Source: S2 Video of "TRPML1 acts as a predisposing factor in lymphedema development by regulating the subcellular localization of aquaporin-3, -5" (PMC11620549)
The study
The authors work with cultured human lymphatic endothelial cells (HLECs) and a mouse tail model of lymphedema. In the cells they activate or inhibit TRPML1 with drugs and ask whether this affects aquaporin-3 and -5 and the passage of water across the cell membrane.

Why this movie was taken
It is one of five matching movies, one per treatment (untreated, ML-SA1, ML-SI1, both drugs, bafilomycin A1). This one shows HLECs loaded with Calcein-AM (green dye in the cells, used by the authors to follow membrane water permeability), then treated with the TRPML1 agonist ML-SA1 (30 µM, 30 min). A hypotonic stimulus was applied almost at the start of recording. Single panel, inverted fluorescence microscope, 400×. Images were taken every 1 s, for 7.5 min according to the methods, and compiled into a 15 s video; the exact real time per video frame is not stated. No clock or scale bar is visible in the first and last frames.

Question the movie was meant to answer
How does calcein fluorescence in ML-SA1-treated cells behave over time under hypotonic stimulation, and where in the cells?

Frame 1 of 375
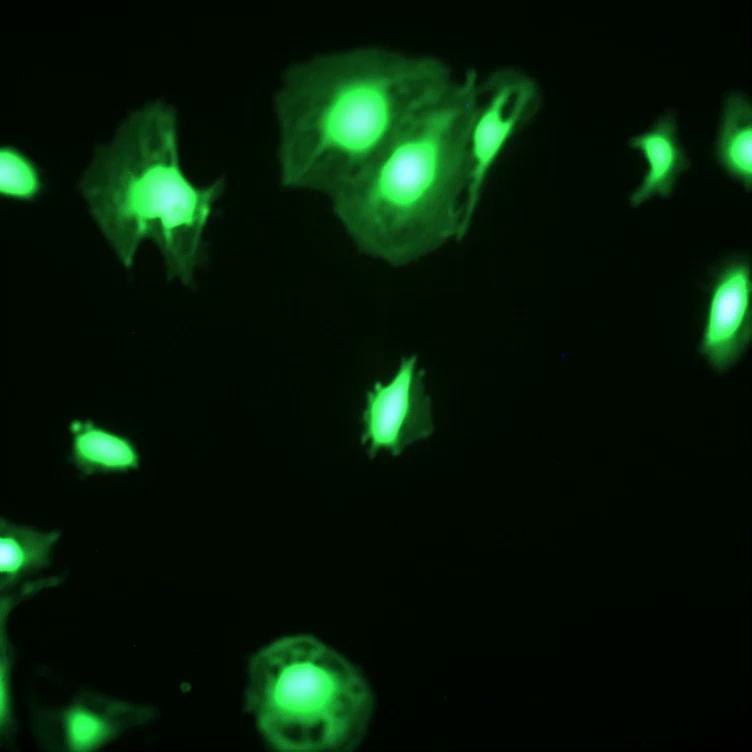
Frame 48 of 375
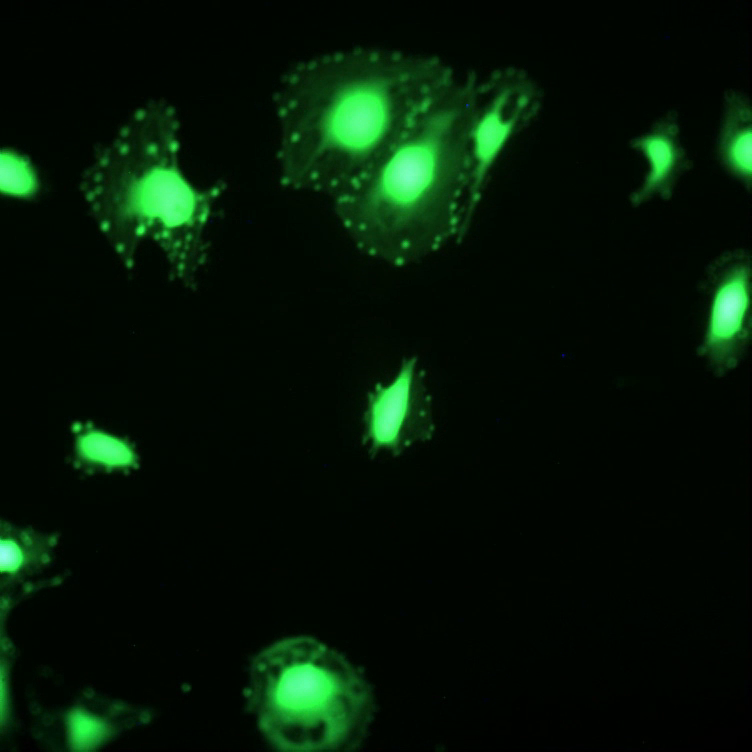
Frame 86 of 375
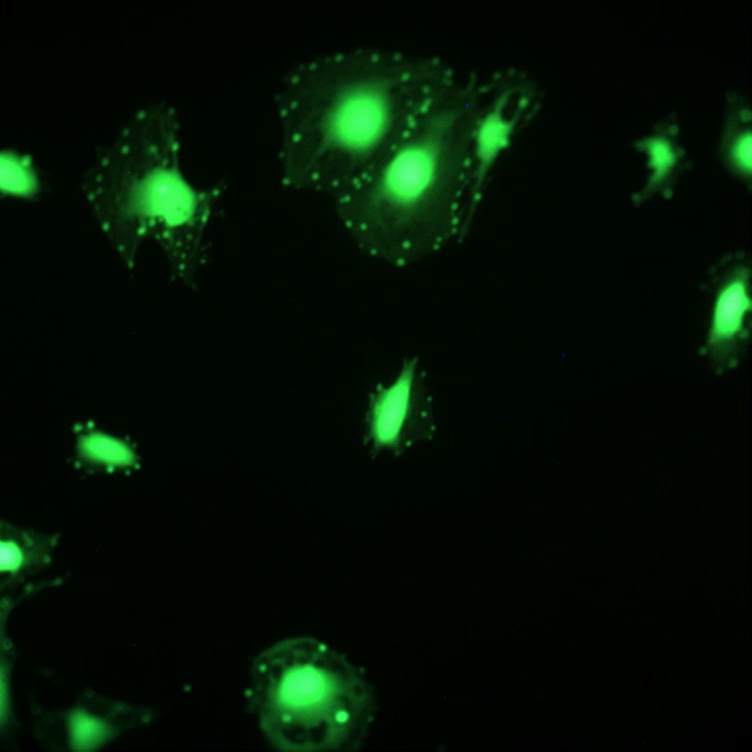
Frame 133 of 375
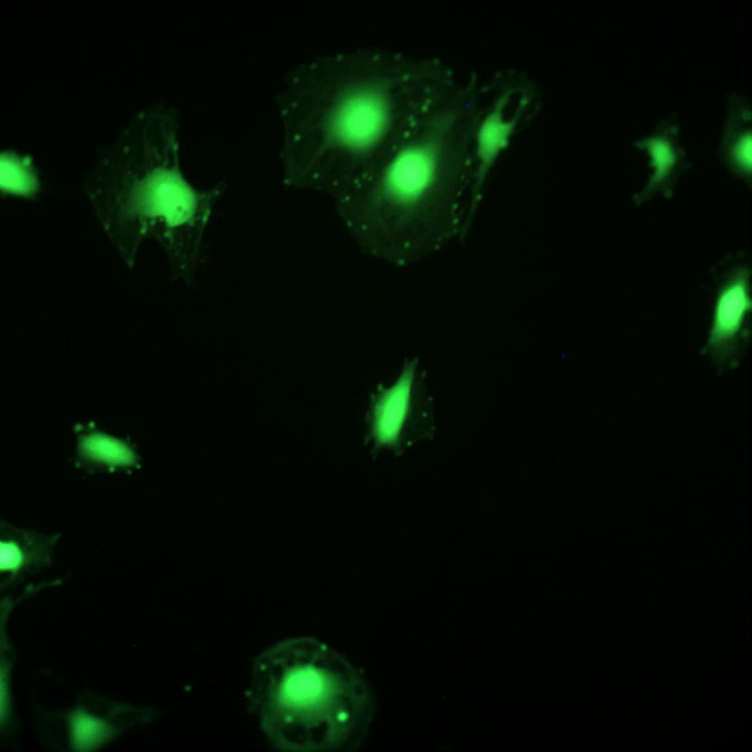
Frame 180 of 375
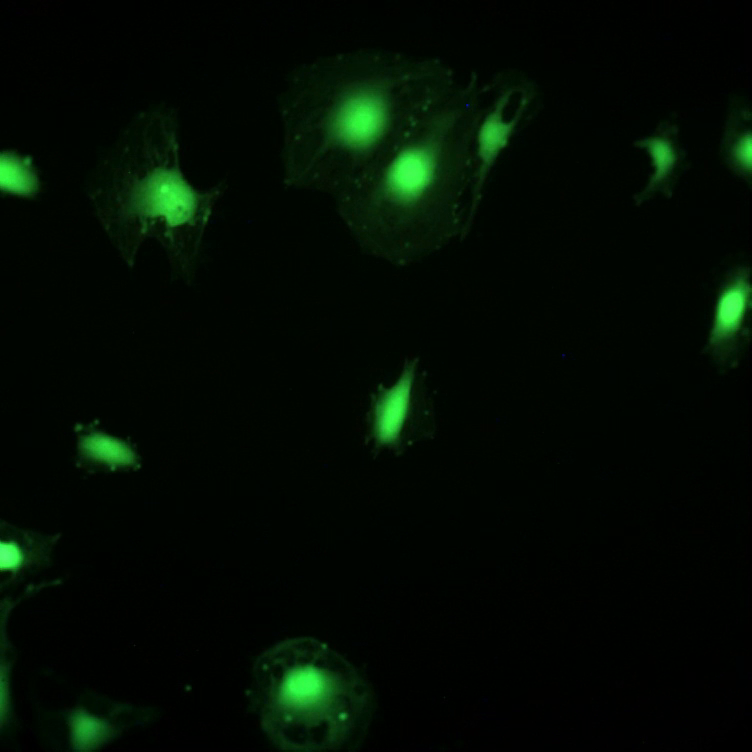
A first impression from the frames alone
Near-synchronous burst of calcein-filled dots after a delay, seen only in the ML-SA1 movie. Seen: after about 30 frames of plain fading, cells that do not touch each other all form round calcein-filled dots within roughly 10-20 frames. According to the notes, the four matching movies show no comparable burst. Established: hypotonic swelling can cause blebbing when pressure lifts membrane off the actin cortex. Inference: ML-SA1 may either speed water entry or weaken membrane-cortex attachment, for example through Ca2+. The second route would give blebs without any change in aquaporins. Calcein brightness alone would miss this response, which the background does not mention.

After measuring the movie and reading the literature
Brief bead-like swellings after dilution, already reported
In the one movie of lymphatic cells treated with a TRPML1-activating drug, dilute fluid is followed by many small dye-filled beads along the thin cell edges, not matched in the four sister movies; the authors already reported this, its cause is untested, and a focus shift makes the onset look more sudden than it is.

Lymphatic endothelial cells in the one ML-SA1 movie fade quietly for about 30 frames and then develop round calcein-filled dots near their thin margins. New dots go from 0 at frame 21 to 11 at 36, 61 at 41 and 95 at 73. Nine of 11 segmented cell objects carry dots that beat dot-free lamella by frame 51, but unevenly: two objects hold 72 of 102. Objects that do not touch respond mostly within ten frames.

One measurement speaks against the apparent suddenness. A bright particle outside the cells blurs at frames 34-36 and refocuses from 39, just when rings turn into filled dots. The dots themselves survive the test: with the particle equally focused, 4 of 102 sites exceed control lamella at frame 24 and 75 of 102 at frame 39. They largely fade by frame 150, yet weak remnants persist to the end.

None of 4 other movies shows a comparable burst; ML-SI1 grows about five late dots. Copied dots were detected in those movies, at reduced efficiency. Still, this is one field per treatment. Only the ML-SA1 field shows a short calcein rise, starting just before the dots; in renal cells such a rise was taken as water entry (PMC9861594). The controls may have swelled less or received the fluid differently. Abrupt background drops in SA1+SI1 and, smaller, in ML-SI1 suggest fluid did arrive there, while the untreated movie shows no such mark.

What is seen is dots; what is inferred is osmotic blebbing of thin lamella. No lateral swelling was measured, and there is no membrane marker. Bleb-like protrusions after mild dilution are known in aquaporin-9 cells (PMC3616121), and weak membrane-cortex adhesion raises osmotic blebbing without extra swelling (PMC4255193). Faster water entry and a weakened cortex, the first reader's two routes, are both possible and untested; the paper shows more membrane aquaporin and weaker F-actin after ML-SA1 (Fig 4).

The finding is not new. The paper describes transient bright spots around the membrane only with ML-SA1, marks them in Fig 5A and ascribes them, as speculation, to sudden water flux. The raw-image pages opened are blots. What remains is the count, the focus disturbance and a timing mismatch: if 375 frames span 7.5 minutes, Fig 5A's '26th second' precedes any dots. Dots like these need not measure aquaporin permeability.

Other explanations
What the dots are (sums to 100%): blebs or lamella swellings about 70%; swollen endosomes or lysosomes, or exocytosis, about 12% (for: TRPML1 is lysosomal; against: calcein is mainly cytosolic and the dots sit at margins); focus shift alone 3% (rejected by the matched-focus test); unresolved 15%.

Why they appear only in the ML-SA1 movie (sums to 100%):
1. Faster water entry through aquaporins, the authors' reading, about 30%. For: calcein rise only here, membrane AQP3 and AQP5 in Fig 4F,G. Against: no block, volume not measured.
2. Weaker membrane-cortex attachment as main driver, about 20%. For: Fig 4E; osmotic blebbing differed without a volume difference in stem cells (PMC4255193). Against: does not by itself explain the early calcein rise.
3. Both together, about 30%.
4. Unequal stimulus or handling between dishes, about 20%. For: no other movie shows a calcein rise, the NC background declines smoothly with no visible mark of fluid addition, and one field per treatment. Against: SA1+SI1 has an abrupt background drop at frames 28-29 and ML-SI1 a smaller one near 36-41, suggesting fluid arrived without a burst.

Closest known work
PMC11620549 (opened), the nearest: same movie, same dots, same contrast with the other treatments, attributed to water flux. Left as new: only the counts, time course, focus dip and timing mismatch.
PMC9861594 (opened at passages): same drugs in renal collecting duct cells; ML-SA1 moves AQP2, depolymerises actin and speeds calcein-reported swelling, ML-SI1 reverses it, bafilomycin has no effect. Plate-reader traces; no dots in the passages read.
PMC3616121 (opened at passages): small osmolarity drops give small bleb-like protrusions in AQP9-expressing HEK cells; other channel and cell, no TRPML1.
PMC4255193 (opened at passages): hypo-osmotic shock gives multiple blebs, in more cells where membrane-cortex adhesion is weaker, without a swelling difference; suspended stem cells.
PMC7817837 (abstract only, not opened): calcium rise in expanding blebs.

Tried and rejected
Pure focus artefact: rejected by the matched-focus test on an off-cell particle, although focus does sharpen the onset. Lateral drift: at most about 2 px. Bleaching as sole cause of dot fading: dots fall far faster than the particle. Missed dots in controls: injected dots are found, though only 22-40 of 102, as many sites already carry texture. Solution wave across the field: weak correlation of onset with x (0.34) and y (0.17), not claimed. Saturation: under 1% of pixels.

